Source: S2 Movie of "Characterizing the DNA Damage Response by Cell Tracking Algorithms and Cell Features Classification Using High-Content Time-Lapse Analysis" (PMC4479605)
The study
The authors film live MCF10A cells (non-malignant human mammary epithelial line) carrying the DNA repair protein 53BP1-mCherry and histone H2B-GFP, before and after X-rays, and use automated image analysis to follow 53BP1 foci (bright spots where the protein gathers).

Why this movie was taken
It is the second of three example cells given 10 cGy (0.1 Gy), a low dose; other cells received 200 cGy. It is one greyscale panel cropped to a single nucleus, computationally centred and registered to reduce nuclear drift and rotation. The channel is not labelled; it is presumably 53BP1-mCherry. Images were taken as Z-stacks with a 20X objective and shown as maximum projections. Of 46 frames, 1-4 are before radiation (15 min apart), 5-13 are after it (5 min apart, frame 13 at 45 min), and 14-46 are 15 min apart, ending at 9 h. No scale bar; a pixel is about 0.3 µm if not resized.

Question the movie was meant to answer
Where in the nucleus are 53BP1 foci before and after a low dose, and do their number, brightness or position change with time?

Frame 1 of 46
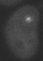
This is the nucleus of a living mammary epithelial cell, in which 53BP1 (presumably the mCherry fusion shown here) patrols the chromatin as a mostly mobile pool. In other work, a double-strand break activates the kinase ATM, which marks the flanking chromatin with γH2AX. MDC1, RNF8 and RNF168 then build ubiquitin marks that, together with methylated histone H4, hold 53BP1 in place. The accumulated protein restrains resection of the DNA ends and favours end joining, and it disperses as repair finishes. A dose of 10 cGy should make only a few breaks per nucleus, so the experiment asks whether so small an insult adds foci that stand out from those the cell already carries.

It already carries one. Before any radiation, most 53BP1 is spread thinly through the nucleoplasm, but one large, bright, slightly elongated focus sits well inside the nucleus toward one end, with a softer halo that could be looser 53BP1 or out-of-focus light. Its size and solitude suggest a 53BP1 nuclear body, which in G1 cells shelters DNA left under-replicated in the previous cycle; a spontaneous break, or two adjacent ones, is also possible. A dim patch toward the opposite end, where 53BP1 is sparse, is probably a nucleolus.

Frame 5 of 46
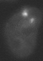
The nucleus is building a second 53BP1 focus, and it starts at about the time of the X-rays. Nothing stands out at this site in the first three frames. A small, faint accumulation appears close to the nuclear edge in frame 4, listed as the last before the dose. By the first frame after 10 cGy it holds about four times as much signal and is the brighter of the two foci, which stay about 3 µm apart and are therefore probably the same two sites.

What began this focus is uncertain. If frame 4 came before the dose, a spontaneous lesion is the likely cause. However, another nucleus given 10 cGy also gains its first bright foci in frame 4, and one given 200 cGy already shows a shower of small foci in its fourth frame. Frame 4 may therefore have been taken at or just after the dose, which would make an X-ray break plausible.

The original focus keeps about the same signal and switches between rod-like and rounder shapes, which suggests flexible chromatin or a changing view of it. Its stability fits a nuclear body or a slow-to-repair break. A faint haze deeper inside, beside the inner focus, is stronger than in frame 4 and may be 53BP1 starting to gather at a third site.

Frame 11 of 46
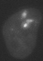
A third 53BP1 accumulation becomes clear between about 5 and 35 min after irradiation, in the same end of the nucleus and deeper inside than the other two. It rises from a faint haze to a soft patch by 15-20 min, blurs again, then appears as the sharpest, brightest focus. The timing suits ATM-driven recruitment to an X-ray break. In other work X-ray foci rise rapidly after exposure (PMC5855741), and in another nucleus given 10 cGy a new rim focus is visible at 5 min and bright by 10 min. However, the last jump takes only 5 min: the peak nearly triples while the total signal there rises by less than half, the edge focus dims and the nuclear texture sharpens, so a focal shift probably contributes. A pre-existing lesion brought into focus remains possible.

The mobile 53BP1 pool thins as the three large foci fill, falling by about a fifth from its level before the X-rays. Much of the gathering is therefore probably real recruitment from the nucleoplasm.

The two older foci persist, becoming lobed, compact or rod-like from frame to frame, perhaps as clustered 53BP1 domains shift on flexible chromatin. A faint speck on the opposite flank, seen clearly only now, may be a small new focus.

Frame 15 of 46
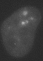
The nucleus begins to lose 53BP1 from its large foci, and the original inner focus comes apart. That focus is a single rod until 45 min after irradiation, is two small, touching spots by 60 min, and by 75 min one lies beside the deep focus while the other sits clearly apart. The rod was therefore probably two neighbouring 53BP1 domains that chromatin motion pulled apart, although fission of one body, or nuclear tilt separating overlapping sites in projection, could look the same. This weakens my single nuclear body reading.

The deep focus stays brightest but fades from 45 min onward, losing about two fifths of its signal by 75 min. The edge focus holds its total until 60 min, then drops by nearly half in 15 min. The nucleoplasm brightens over the same interval, back to near its level before the X-rays. That argues against bleaching and fits 53BP1 leaving marked chromatin for the mobile pool as repair progresses, though a focus change may contribute. In other work, X-ray foci likewise begin to decline within about 75 min (PMC5855741).

The flank speck persists weakly, supporting a real small focus. Another speck sharpens at the opposite end by 75 min, too briefly seen to call a late radiation focus.

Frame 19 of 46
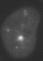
The nucleus largely dismantles its older 53BP1 foci while a new site assembles elsewhere. Between 75 and 120 min after irradiation, the edge focus, the deep focus and the two fragments of the original rod fade to weak patches. The mobile pool stays high and the small opposite-end speck stays sharp over the same frames, so bleaching or a general loss of focus is an unlikely cause. Release of 53BP1 as local marks are erased is more likely. The edge focus partly returns, two-lobed, by 135 min, so fading there cannot be read as finished repair.

Near the nuclear centre, a focus absent at 105 min is clear by 120 min and the brightest in the nucleus by 135 min, when it holds two to three times as much signal as 15 min earlier. The deep focus is still faintly visible about 3-4 µm away, so this is probably not that focus having moved. Its onset is late for a direct X-ray break; a spontaneous or replication-linked break, or delayed processing of a lesion, is plausible.

The opposite-end speck, which I had held back from calling, persists throughout and is a genuine small focus. The flank focus strengthens, stretches into a rod, then compacts, perhaps on moving chromatin.

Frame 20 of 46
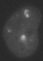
The edge site holds 53BP1 strongly again at 150 min: over this 15 min its two faint lobes become a bright curved band ending in a compact spot. Such a regained focus at the same place suggests that the lesion and its marked chromatin were still there during the fading. The band may be several 53BP1 domains strung along a folded chromatin stretch. In other work, super-resolution imaging finds irregular 53BP1 foci that stretch and collapse and contain subcompartments of different mobility, alongside compact foci that stay still (PMC12461648).

The central focus dims and blurs, with a diffuse tail beside a dark area that is probably a nucleolus. It loses about a quarter of its total signal, so it could be releasing 53BP1, but one site sharpening as another softens also fits a change in focus or nuclear tilt.

The opposite-end speck no longer stands out, either repaired or out of view. The flank focus persists as a small crescent, so its chromatin is probably still rearranging.

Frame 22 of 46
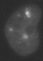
The central site is probably giving up 53BP1 while the edge site keeps and condenses its own. At 165 min the central focus still has a sharp core within a haze, but by 180 min a broader, dimmer patch remains beside a dark, probably nucleolar, region. Its peak falls by about a third in that last step but its total by only about a fifth, so spreading or defocus accounts for part of the change. It still holds the second strongest signal in the nucleus. Having lasted about an hour so far, it behaves like a transient lesion moving toward repair. The edge focus brightens over the same 15 min and the flank focus holds its own, so bleaching cannot explain the loss.

The edge band straightens into a row of lobes, then gathers into a bright core with a faint tail. The flank crescent likewise becomes a compact spot. Both suggest flexible damaged chromatin that refolds while still holding 53BP1, though nuclear tilt could change these shapes too.

A faint patch between the edge and flank sites persists, perhaps as a minor accumulation. A weak speck toward the opposite end, present in both later frames, may be the earlier one in a dimmer state.

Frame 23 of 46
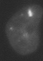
The edge site gathers still more 53BP1 while the central site keeps losing its own. Between 180 and 195 min the edge focus takes up its faint tail and its dimmer lobe brightens to match the core, leaving one compact rod, the brightest structure in the nucleus. Its total signal rises by about two fifths, so the marked chromatin there has probably bound more 53BP1 as well as folding together, though better focus could sharpen it too. This site, first seen in frame 4, is still enriched more than three hours after the X-rays, so it probably holds a slow-to-repair lesion or a nuclear body.

The central focus breaks down into two weak specks in a haze and loses another third of its signal, leaving about a third of what it held at 135 min. That supports my reading that it is releasing 53BP1 as repair nears completion. Opposite changes in one nucleus suggest that each site's local marks set its 53BP1 level, although tilt could favour one site over the other.

The flank focus dims, losing up to half of its small total. The faint patch near the edge site and the speck toward the opposite end both persist, supporting them as small, real accumulations.

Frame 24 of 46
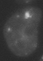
The edge site's marked chromatin is unfolding again while still holding most of its 53BP1. By 210 min the compact rod has become a broader, slightly dimmer block with a short side arm reaching toward the near end of the nucleus. A 53BP1-bound domain has probably swung out of the cluster, so the packing I described at 195 min was temporary. Rotation of the nucleus could also expose a domain that was previously hidden behind the others, and the small dimming is not enough to call repair.

The central site has lost its two specks and keeps only a faint haze, which further supports 53BP1 release there about 90 min after the focus became clear.

The flank focus stays compact and the faint patch near the edge site persists, now close to the nuclear rim. Weak specks sharpen near the rim toward the opposite end, but one frame cannot separate new small foci from a changed view of the nucleus.

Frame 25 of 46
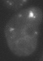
The edge site packs its 53BP1 more tightly again, while a separate focus appears on the opposite flank. By 225 min the broad block has become a brighter, compact wedge, and its side arm is now a discrete spot beside it. This supports the idea of a distinct 53BP1-bound domain on a flexible chromatin link, and the rebound shows that the dimming at 210 min was not repair. Sharper focus could contribute to the brightening.

The new focus lies near the rim beside the dark, probably nucleolar, region, where no spot stood out 15 min earlier. Nearly four hours after 10 cGy it is late for a direct X-ray break, so a spontaneous or replication-linked lesion is plausible. The edge focus shifts by roughly half a micrometre toward that side, but the flank and intermediate foci keep almost the same distance from the rim. There is thus only weak sign of a roll, though an older site may still have come into view.

The flank focus stretches into a wedge again. The weak rim specks toward the opposite end disappear, so they do not count as lasting foci.

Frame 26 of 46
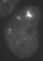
The edge site opens into at least three 53BP1-rich arms that stay joined at a bright core. By 240 min the compact wedge has become a Y, and the spot beside it is gone, probably drawn into the brightest arm. Damaged chromatin seems to keep refolding without releasing much 53BP1, which favours a cluster of linked domains over one solid body, although a turned nucleus could reveal arms that overlapped before.

The opposite-flank focus fades to a faint patch within 15 min. That is quick for assembly and repair of a new lesion, so a site passing through view is at least as likely.

The intermediate focus brightens and lengthens, strengthening the case for a real 53BP1 site there. The flank focus dims and splits into two touching lobes, perhaps neighbouring domains separating. A weak speck deeper toward the opposite end needs to persist before it counts.

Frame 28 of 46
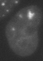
The edge site keeps its 53BP1 but spreads it more evenly over its domains. By 255 min the Y has become a broad wedge with faint spurs, and by 270 min an elongated bar with one side arm. The peak falls by about a sixth while the total signal and the bright area barely change, which fits refolding of linked, marked chromatin better than release, so the lesion or nuclear body is probably unresolved at 4.5 h.

The flank focus blurs into a streak, then returns as one compact spot, so the two lobes at 240 min did not separate lastingly. It moves about a micrometre further from the rim. The intermediate focus shifts the same way by about half as much, and the opposite-flank patch vanishes, but the edge focus hardly moves. The nucleus could be rolling slightly, or these foci could be moving with local chromatin.

The intermediate focus tightens, then dims, too briefly to call repair. The deep speck no longer stands out, so it does not count. A neighbouring nucleus shows several compact foci, though movement or focus may have revealed them.

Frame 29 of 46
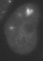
The intermediate site is probably releasing 53BP1, while the edge and flank sites hold on to theirs. By 285 min the intermediate focus is only a faint streak, its second successive dimming. The nucleoplasm and flank focus stay about as bright, so bleaching or general loss of focus is an unlikely cause. The decline now fits erasure of the local ubiquitin marks as repair finishes better than it did at 270 min, but this site has been faint before and could still drift out of focus or recover.

The edge site keeps its bar-and-arm arrangement for a second frame, which suggests that the linked 53BP1 domains can hold a shape for at least 15 min. The bar's inner end dims slightly and the arm separates more clearly, a change small enough for local refolding or tilt to explain, so there is no sign of resolution.

The flank focus stretches from a spot into a short rod without obvious loss of 53BP1, continuing its reversible shape changes. No new focus stands out.

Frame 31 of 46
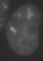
The edge site unravels and probably loses 53BP1, while the flank site gains it. By 300 min the bright bar-and-arm becomes a dimmer zigzag holding about half as much signal, and by 315 min a string of weak beads, with a faint side arm, holding about a third. This is the strongest support yet for linked 53BP1 domains along a flexible chromatin stretch. Unlike at 270 min, total brightness drops sharply and the bright area shrinks, so spreading alone cannot explain it. Some release is likely, but this site has faded and recovered before, so repair cannot be called.

The flank focus lengthens and brightens, its total rising about threefold in the last 15 min, to become the strongest in the nucleus. That rules out bleaching as the common cause and suggests recruitment there. The dark, probably nucleolar, regions also change outline, so rolling or refocusing may favour one site over the other.

The intermediate focus regathers into a weak spot, so release there is not complete. Beside it, a rim speck appears at 300 min and strengthens by 315 min, perhaps a small new accumulation.

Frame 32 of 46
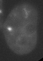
The edge site probably continues to lose 53BP1, while the flank site draws more in and packs it into one compact body. By 330 min the edge beads have become a thin, faint strand with a weak side branch, its signal falling by nearly half again. The marked chromatin seems to stay extended as 53BP1 leaves it, which strengthens the case for release, though this site has recovered from such a low before.

The flank rod collapses within 15 min into a rounded spot, the brightest in the nucleus. Its total signal rises by about half while its core narrows, so folding of linked domains alone does not explain the gain and new recruitment is likely. Both sites keep roughly their distances from the rim and the nucleolus-like regions change little, so rolling is a weaker explanation than at 315 min, although focus could still differ.

The intermediate spot and rim speck both fade to faint haze. Their gains at 315 min were therefore short-lived, and the rim speck does not yet count as a lasting focus.

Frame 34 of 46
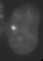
The edge site has now lost most of its concentrated 53BP1. Its faint strand breaks into separate weak specks by 345 min, the inner one brightest, and by 360 min two dim specks remain in a haze. This third successive drop, now with the strand's continuity gone, strengthens the case for release from marked chromatin as a long-lived lesion or nuclear body resolves. The nucleolus-like regions also blur by 360 min, so defocus may exaggerate the loss, and this site has recovered before.

The flank site keeps its 53BP1 and is the only strong focus left. It broadens as its peak dips at 345 min, then regains a bright core with a side lobe by 360 min. That reversible trade between area and peak supports refolding of linked domains over large gains or losses of protein.

The intermediate site stays a faint patch, while the rim speck disappears and so does not count. The nucleus develops a shallow waist on the side opposite the flank focus, so deformation or rolling may also alter these shapes.

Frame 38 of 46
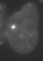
The flank site gains 53BP1 while it repeatedly refolds, with no sign of resolving by 7 h. Its focus stretches into a wedge by 375 min, opens into two dimmer, touching lobes at 390 min, regains a bright head with a tapering tail at 405 min, then becomes one rounded, bright spot by 420 min. At 390 min the peak drops by about a third but the total by less than a tenth, as expected if linked domains spread apart and then draw together. Over the whole hour the total rises by about two fifths, so recruitment continues alongside the refolding.

The edge site does not recover as it did earlier. Its weak specks merge into a faint patch, then fade by 405 min, which strengthens the case for 53BP1 release. However, a small speck appears near the tip of that end at 405 min and sharpens by 420 min. It could be a remnant carried outward as that end tapers, or a new accumulation.

The nucleus loses its waist and gains a notch between the flank focus and the tapered end, so deformation or rolling could also reposition foci. A weak haze near the nuclear centre recurs through these frames but is too diffuse to call a focus.

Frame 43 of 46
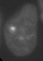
The flank site may now be starting to give up 53BP1, more than 8 h after irradiation. Its focus stays compact and bright through 450 min, then opens into two dimmer lobes at 465 min. It rounds up again by 480 min without regaining its peak, and at 495 min it is broader but still dim. Earlier refolding restored the brightness when the domains packed together, so this failure fits modest release. However, the nuclear margin beside it also blurs, so local thinning or defocus could account for the loss, and repair cannot be called.

The weak deeper spot persists as a haze, then gathers into a small focus from 465 min onward, so it now counts as a real, weak 53BP1 accumulation. It could be a late lesion or an older site re-enriching. By 495 min a faint strand runs from near it toward the opposite flank, perhaps 53BP1-bearing chromatin beside a nucleolus or a fold in the nucleus.

The tip speck vanishes by 435 min and the edge site stays empty, further supporting its resolution.

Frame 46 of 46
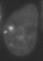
The flank site repacks its 53BP1 but ends the movie lower, while a new accumulation appears beside it at the nuclear rim. The broad flank focus regains signal and a bright core by 510 min and is most compact and brightest at 525 min. The dip I read as release at 480-495 min was therefore at least partly reversible, by refolding or refocusing. By 540 min, however, its total has dropped by about a quarter from 510 min, so modest release remains possible.

The rim focus is absent at 510 min, distinct at 525 min and slightly brighter at 540 min. It is too late to be a prompt response to an X-ray break; a spontaneous or replication-linked lesion is plausible. The nuclear notch fills out just beforehand, so reshaping or rolling may instead have exposed an older site. The flank focus loses about as much signal as the rim focus holds when it appears about 2 µm away, so a domain separating from it also cannot be excluded.

A weak speck toward the rounded end persists for two frames. The deeper focus stays weak and hazy around a small core, and the strand disperses. At 9 h the edge site remains empty, and this nucleus alone does not separate a dose-induced set of foci from background turnover.

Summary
53BP1 moves freely through this mammary epithelial nucleus until chromatin around a lesion is marked to hold it; in other work, these marks are γH2AX-driven ubiquitin and methylated histone H4. It then restrains DNA-end resection and favours end joining. The nucleus first held one large inner focus. An edge focus appeared in frame 4, around the time of the X-rays. A deep focus became clear by about 35 min after 10 cGy, and a small flank focus was visible by then. As these foci filled, the mobile pool thinned by about a quarter by 45 min, then recovered as they emptied. The inner focus split at 60-75 min, and it and the deep focus faded by 120 min. A central focus appeared at 120 min and was almost gone by 210 min. The edge site dimmed, recovered by 150 min, held its highest level from about 195 to 285 min, unravelled into a strand by 330 min and was empty from about 405 min, probably because 53BP1 was released. The flank focus became the strongest by 315 min, kept gaining until about 450 min and lasted, somewhat reduced, to 540 min, when a new rim focus lay beside it.

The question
The movie answers this partly. It shows where foci sit and how they change: one inner focus at the start (frames 1-3), joined by a faint edge focus in frame 4. Later foci lie at the edge, flank and centre (frame 20), with a brief one on the opposite flank (frame 25). Clear foci stay few, roughly one to four, while brightness changes strongly and dominance passes from edge to flank (frames 25-32). Most sites keep their approximate positions, with local refolding. The edge and deep foci (frames 4-11) are the best radiation candidates. Frame 4 is listed as before the dose, but another 10 cGy nucleus gains its first bright foci in that frame too, and a 200 cGy nucleus already shows many small foci in its fourth frame, so its timing is doubtful. In a third 10 cGy nucleus new foci appear by 5 min, and the brightest of them fades by about 2.5 h. Background turnover also occurs without dose: in another nucleus filmed for 6.5 h before irradiation, foci appear and fade over hours. One nucleus therefore cannot separate dose from background.

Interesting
First, the edge focus repeatedly changes between compact bodies and strings (frames 20-32), often with little change in total signal. This could be linked 53BP1 domains on flexible chromatin, like the irregular, stretching foci with subcompartments seen by super-resolution elsewhere (PMC12461648). Confidence is moderate, because rolling and projection also change shape. Fast 3D super-resolution imaging with labelled chromatin would test it.

Second, the edge site empties as the flank site starts to fill, and the flank focus then persists to 9 h. Local lesion type or chromatin state may set 53BP1 lifetime; the persistent site could be a nuclear body or a slow-to-repair break. I am fairly sure the fates differ, but unsure why. Photobleaching recovery at each site, followed by γH2AX, RIF1 and heterochromatin staining of the same nucleus, would help.

Third, a weak focus gathers from 465 min, out of a faint haze near where the central focus faded, and remains as a small core at 540 min. It could be a lesion re-engaging 53BP1, or a separate one. Confidence is low, since nuclear rolling makes positions unreliable. Tagging a locus or nucleolus as a landmark, with a replication marker such as PCNA, could distinguish these.

